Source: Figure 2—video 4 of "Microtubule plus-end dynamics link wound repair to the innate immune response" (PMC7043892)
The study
The authors use a short 405 nm laser pulse to wound the epidermis of living, levamisole-immobilised young adult C. elegans. They film what happens inside the main epidermal cell, hyp7, a large syncytium under the cuticle, and study the cytoskeleton, wound repair and the immune response.

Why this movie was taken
It shows two cytoskeletal markers together in the same worm, both expressed in the adult epidermis, with no RNAi treatment mentioned. Red is Lifeact::mKate2 (col-62 promoter), which labels filamentous actin. Green is EBP-2::GFP (col-19 promoter), the worm EB1, which binds the growing plus ends of microtubules. It is a single merged panel; the same channels are shown separately in videos 1 and 3. Each worm was wounded one to three times in the lateral epidermis, with a laser spot about 2 µm wide. The caption says an asterisk marks the wound site. The clock is min:sec and runs from 00:00 to 08:19, about 3.3 s per frame (calculated from 151 frames). The laser is normally fired between the first and second image stacks. Scale bar 5 µm.

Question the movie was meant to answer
How are actin and EB1 distributed before and after a laser wound, and how do their positions compare over time?

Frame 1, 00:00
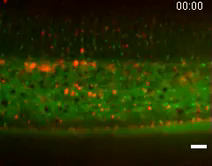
The system is hyp7, a syncytium whose shared cytoplasm lies under the cuticle, so a puncture threatens the whole epidermis unless its membrane is resealed quickly. Actin filaments support the cortex and membrane traffic, while microtubules serve as tracks and structural supports; EBP-2 binds their growing plus ends, so moving comets would report polymerisation, and unbound EBP-2 fills the cytosol. In earlier work on this epidermis, wounding triggers a calcium rise and an actin ring that closes around the wound. The laser pulse will test whether microtubule growth is also redirected there, and where it sits relative to actin.

Here hyp7 looks unwounded: neither marker forms a ring or focus. EBP-2 fills the thick lateral cytoplasm diffusely with small puncta, and the dark round gaps are probably vesicles, lipid droplets or other organelles that exclude it. In the dimmer neighbouring band, probably where hyp7 thins over body-wall muscle, faint puncta line up around the body's circumference, consistent with the circumferential microtubules known there. Lifeact marks scattered spots and larger clusters along the border between these regions, which may be actin-rich patches or mKate2 accumulating in endolysosomes. A single frame cannot show which EBP-2 puncta are growing ends.

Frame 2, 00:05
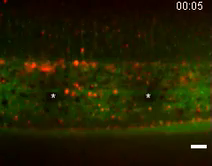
Hyp7 has now been punctured at two lateral sites, and the immediate response is loss of signal; repair structures have not yet assembled. EBP-2 falls to roughly a third of its earlier level just outside each core, well beyond the 2 µm laser spot, and by about 30% between the wounds. Because most EBP-2 here is diffuse, the pulse has probably bleached GFP that then mixes with its surroundings, perhaps with some cytosol leaking or being pushed aside. Lifeact also drops by about a third to a half beside the cores, while most bright spots farther away stay in place. A narrow line running along the body past both wounds keeps more EBP-2 than the hyp7 on either side, so it may be a separate compartment such as the seam.

The bright EBP-2 puncta in the thin band over muscle, far from the wounds, nearly all vanish, whereas the fixed lines and spots around them stay sharp. That argues against a focus shift. Plus-end growth probably stalls, or EBP-2 leaves the ends, across hyp7, perhaps through the known wound calcium rise; bleaching alone should dim fixed and growing structures alike.

Neither marker forms a ring at either site, so recruitment, if it occurs, must follow this damage phase.

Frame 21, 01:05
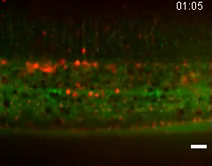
Hyp7 is now concentrating EBP-2 at both punctures, ahead of any visible actin ring. Beside the first wound, an EBP-2 streak on the narrow longitudinal line brightens from about 00:21 and grows into a patchy partial rim; by 01:05 it is about 1.6 times brighter than the same line midway between the wounds. The second wound gains a clear cluster by about 00:45. Because these patches exceed the nearby cytosol, refilling of a bleached area cannot alone explain them. Local microtubule growth is possible, but growing ends are almost absent elsewhere at this stage, so EBP-2 binding to damaged membrane or other structures is a serious alternative, and no comets can be tracked here.

The dark EBP-2-poor core shrinks to half or less of its area at both wounds, as cytoplasm or EBP-2 re-enters the damaged zone. Diffuse EBP-2 partly refills within several micrometres of each wound, consistent with mixing. Between the wounds it stays about 30% below its starting level, so lasting bleaching or some cytosol loss remains possible.

Lifeact spots hold their positions, with no enrichment at either wound, so detectable actin recruitment lags EBP-2 here.

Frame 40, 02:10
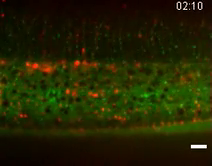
Hyp7 is building its EBP-2 accumulation into a rough ring at the first wound, still without a matching actin ring. The partial rim extends around the core between about 01:15 and 01:40, giving a patchy ring a few micrometres across with a bright clump on one side; by 02:10 it is looser and slightly dimmer. At the second wound EBP-2 stays a broader, irregular cluster. The dark core refills to about 1–1.5 µm² at both sites, so most of the emptied zone has been reoccupied before actin arrives. Sustained microtubule growth into the wound is likely, although stable binding to damaged structures would look similar.

Away from the wounds, moving EBP-2 puncta return from about 01:10 and are back near their pre-wound number by about 01:45. The few that can be followed over muscle run around the circumference at about 0.15–0.2 µm/s, close to EBP-2 comets measured here in unwounded worms (PMC5053806), so they are growing plus ends. Fixed structures in the same band keep their contrast throughout, which makes this a real restart of growth rather than a focus change. A fall in calcium is a weak explanation, because wound calcium in this epidermis stays high for an hour or more (PMC7855202); recovery may come from elsewhere.

No Lifeact gathers around the cores, so EBP-2 still leads detectable actin.

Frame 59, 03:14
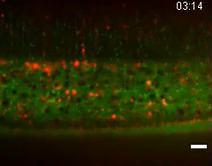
Hyp7 now begins to gather actin around both punctures, nearly together and well behind the first EBP-2 accumulation. Near the second wound, a discrete Lifeact spot appears by about 02:31, roughly 6 µm from the core, and brightens; further patches join it by about 02:54, one of them elongated. At the first wound the signal is more diffuse and closer in: Lifeact within 3 µm of the core starts rising at about 02:40 and resolves into small patches by 03:04–03:14. Known work here shows that wound actin depends on CDC-42 and Arp2/3, with non-muscle myosin opposing it (PMC7855202), so these may be nucleation sites, though no ring has formed. Actin-coated vesicles or endolysosomes drawn to the damage would look similar. Older Lifeact spots mostly hold or fade, so a focus shift alone is unlikely.

The first EBP-2 accumulation meanwhile subsides, reaching its low near 02:50. This decline began by about 02:00, before Lifeact rose, so actin assembly did not start it; the early EBP-2 burst may simply be transient. By 03:14 EBP-2 is turning upward again beside the cores as actin patches appear.

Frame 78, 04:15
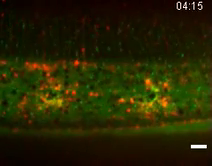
Hyp7 is now assembling actin around both punctures, and EBP-2 builds up again at the same time. At the second wound, the older Lifeact patches brighten in place and new ones appear around the core by about 03:45, forming a broken outer ring several micrometres out. The patches show no measurable net inward movement, which favours local actin assembly over transport of existing patches, although vesicles arriving from another depth would look similar. Lifeact spots between the wounds do not gain, so the response is local.

This second EBP-2 rise covers much of the actin zone: a crescent hugs the second core from about 03:34, but fainter EBP-2 spreads several micrometres among the Lifeact patches, and at the first wound the two markers form a largely overlapping, patchy rim. Before actin appeared the two signals were almost unrelated pixel by pixel, so the overlap is unlikely to be leakage between channels. Microtubule growth and actin assembly therefore advance through the same cortex here, and their timing cannot show which drives which. Neither core shrinks in this interval, so actin is accumulating before visible closure.

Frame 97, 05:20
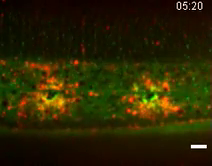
Hyp7 is turning scattered actin sites into a broad, patchy halo around each puncture, with EBP-2 running through its inner half and brightest at the core's edge. At the second wound, the older Lifeact patches stay nearly in place while signal fills in between and beyond them, mainly on one side of the core. Net inward movement is still undetectable, which supports local actin assembly over inward sliding, although accumulation of actin-coated vesicles would look similar. Lifeact between the wounds does not increase comparably.

EBP-2 brightens steadily along the second core's edge from about 04:45, and another EBP-2 patch grows roughly 5 µm away, between actin patches. The first wound gains a thin bright EBP-2 rim, but its surrounding EBP-2 still overlaps the actin as strongly as at any time so far, so separation into zones has only begun. At the second wound the overlap is already loosening. Continued plus-end growth into the wound could maintain the inner rim while actin builds outside it. The second dark core becomes less regular and somewhat smaller, but neither core closes, so the actin halo is not yet a contracted ring.

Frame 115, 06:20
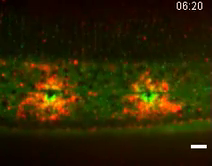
Hyp7 is sorting the two systems into clearer concentric zones: EBP-2 draws in around each core while the actin halo keeps its extent and brightens. At the first wound, the thin EBP-2 rim thickens into a bright crescent, mainly between 05:40 and 06:01, on one side of the core; the second wound's crescent also becomes more compact. The overlap between EBP-2 and Lifeact falls at both wounds. The dark gaps narrow markedly as EBP-2 fills their edges, to about 0.5 µm² at the first wound and less at the second, which suggests microtubule growth into the damaged zone but does not show membrane closure.

Lifeact patches broaden and merge largely in place, including an arc far from the first core, again favouring local assembly. Near the second wound, the separate EBP-2 patch noted at 05:20 becomes actin-dominated. Spots between the wounds dim, so the halo's gain is local.

A narrow strip about 1.5 µm wide, running along the body beside the cores, stays poor in actin and cuts through both halos. It coincides with the line that kept more EBP-2 just after wounding, so it is probably a different compartment, the seam or its border with hyp7, rather than only a cuticle ridge. Neither halo contracts as a ring.

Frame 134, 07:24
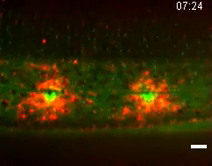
Hyp7 is now filling the wound cores with EBP-2 while clearing it from the surrounding halo, and the second wound leads. Its crescent thickens inward and covers most of the dark gap by about 06:54, leaving a compact patch that persists to 07:24. The first wound's crescent also thickens, but a smaller dark notch remains, so the two sites progress at different rates. EBP-2 more than 3 µm from the cores declines over the same minute, so this is an inward redistribution of the response, not just further gain. Microtubule plus ends probably grow into cytoplasm re-entering the damaged zone, although EBP-2 bound to repair material would look similar; neither proves that the membrane has sealed.

Actin stays mostly outside this EBP-2 centre and remodels its halo. At the second wound, an outer arm and a patch on the opposite side of the strip dim, while separate Lifeact patches strengthen at the halo's other outer edge. Patches now creep inward, at roughly 0.1–0.2 µm/min on average, too slowly to account for the redistribution alone, so turnover appears to dominate. The strip still divides both halos, with a mixed Lifeact–EBP-2 streak along its border at the first wound, consistent with a structural boundary shaping assembly.

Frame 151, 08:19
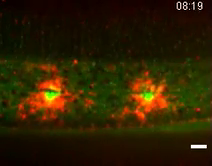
Hyp7 now fills the first wound's core with EBP-2, catching up with the second. The remaining notch closes mostly by about 07:44, leaving a compact wedge that ends at the dark strip. The second core's EBP-2 becomes smaller and rounder by 08:19, with actin pressing closer around it and into the core area. Straight streaks carrying both markers now radiate from this core on the far side of the strip, perhaps microtubules and actin aligned together. Microtubule ends have probably occupied the repaired or refilling cytoplasm, though membrane sealing remains untested.

Actin is consolidating near both cores: inner Lifeact patches merge into denser zones, while several outer ones fade, notably at the second wound's far edge. The halo now shrinks, its mean radius falling by about 0.4–0.6 µm in under a minute. Patches creep inward at only about 0.1–0.2 µm/min on average, so most of this comes from inner gain and outer loss, with a smaller contribution from inward flow. Known work here finds that myosin opposes rather than drives wound actin closure (PMC7855202), which fits assembly more than purse-string contraction.

The movie ends with EBP-2 nested inside a broad, patchy actin halo, overlapping mainly at their border. EBP-2 arrived first at these two wounds, which is compatible with microtubules guiding actin assembly, but only disrupting microtubules could test that dependence.

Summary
Hyp7 is a syncytium, so a puncture threatens one large shared cytoplasm, and the cell must repair it by reorganising its own cortex and tracks. Before wounding (00:00), EBP-2 is mostly diffuse with small puncta, and Lifeact marks scattered spots. By 00:05 EBP-2 has dropped around two punctures and about 30% between them, probably mainly through bleaching, and the puncta far from the wounds have almost vanished. EBP-2 then gathers at both wounds from about 00:21–00:45, forming a rim or cluster, and the dark cores largely refill by 02:10. Moving puncta return from about 01:10 to 01:45. The EBP-2 accumulation subsides to a low near 02:50, after Lifeact has begun rising at about 02:40 at both wounds. A second EBP-2 rise then accompanies actin through a largely shared zone (04:15–05:20). From 05:20 the two separate: EBP-2 draws in and fills the cores by 07:44, while the actin halo keeps its extent until about 07:24 and then tightens. Microtubule growth into the wound probably explains the inner zone, but comets could not be followed there and membrane sealing was not measured.

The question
The movie answers the positional question clearly for these two wounds in one worm, and the mechanism only partly. Before wounding neither marker is focused at the future wound sites. Afterwards EBP-2 accumulates first (01:05), then actin and a second wave of EBP-2 rise together and overlap (04:15), and finally they nest, with EBP-2 in a compact centre and actin in a broad halo (06:20–08:19). The nested end state also appears in the study's other recording of both markers, but there no EBP-2 ring precedes actin, so the early EBP-2 phase is not general. In another companion recording, labelled microtubules disappear around the wound within 45 s and single ones later grow back toward the actin, which supports regrowth as the source of the inner EBP-2. The order does not show dependence, and EBP-2 enrichment alone cannot separate growing ends from other binding.

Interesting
EBP-2 puncta over the muscle, far from the wounds, vanish by 00:05 and resume at about 0.15–0.2 µm/s within two minutes, while fixed structures in the same band keep their contrast. Wounding may therefore pause plus-end growth across hyp7. Confidence is good for the pause, which is not a focus change, and low for calcium as its cause, because wound calcium here stays high for an hour or more (PMC7855202). GCaMP with fast comet tracking, calcium-channel mutants, and a sham 405 nm pulse would test it.

A narrow line along the body keeps more EBP-2 than hyp7 at 00:05 and later stays poor in actin, dividing both halos (06:20–08:19). It is probably the seam or its border with hyp7, limiting assembly there. I am confident of the strip, moderately of its identity; a junction or seam marker and wounds placed away from it would test this.

Actin patches show no net movement until about 05:40, then creep inward at about 0.1–0.2 µm/min while outer ones fade and inner ones merge. Closure may rely on turnover biased inward, with slow flow added, which fits known Arp2/3-dependent assembly that myosin opposes (PMC7855202). Confidence is moderate, since vesicles could look similar; photoconverting labelled actin, with Arp2/3 or myosin inhibition and a membrane marker, would distinguish these.

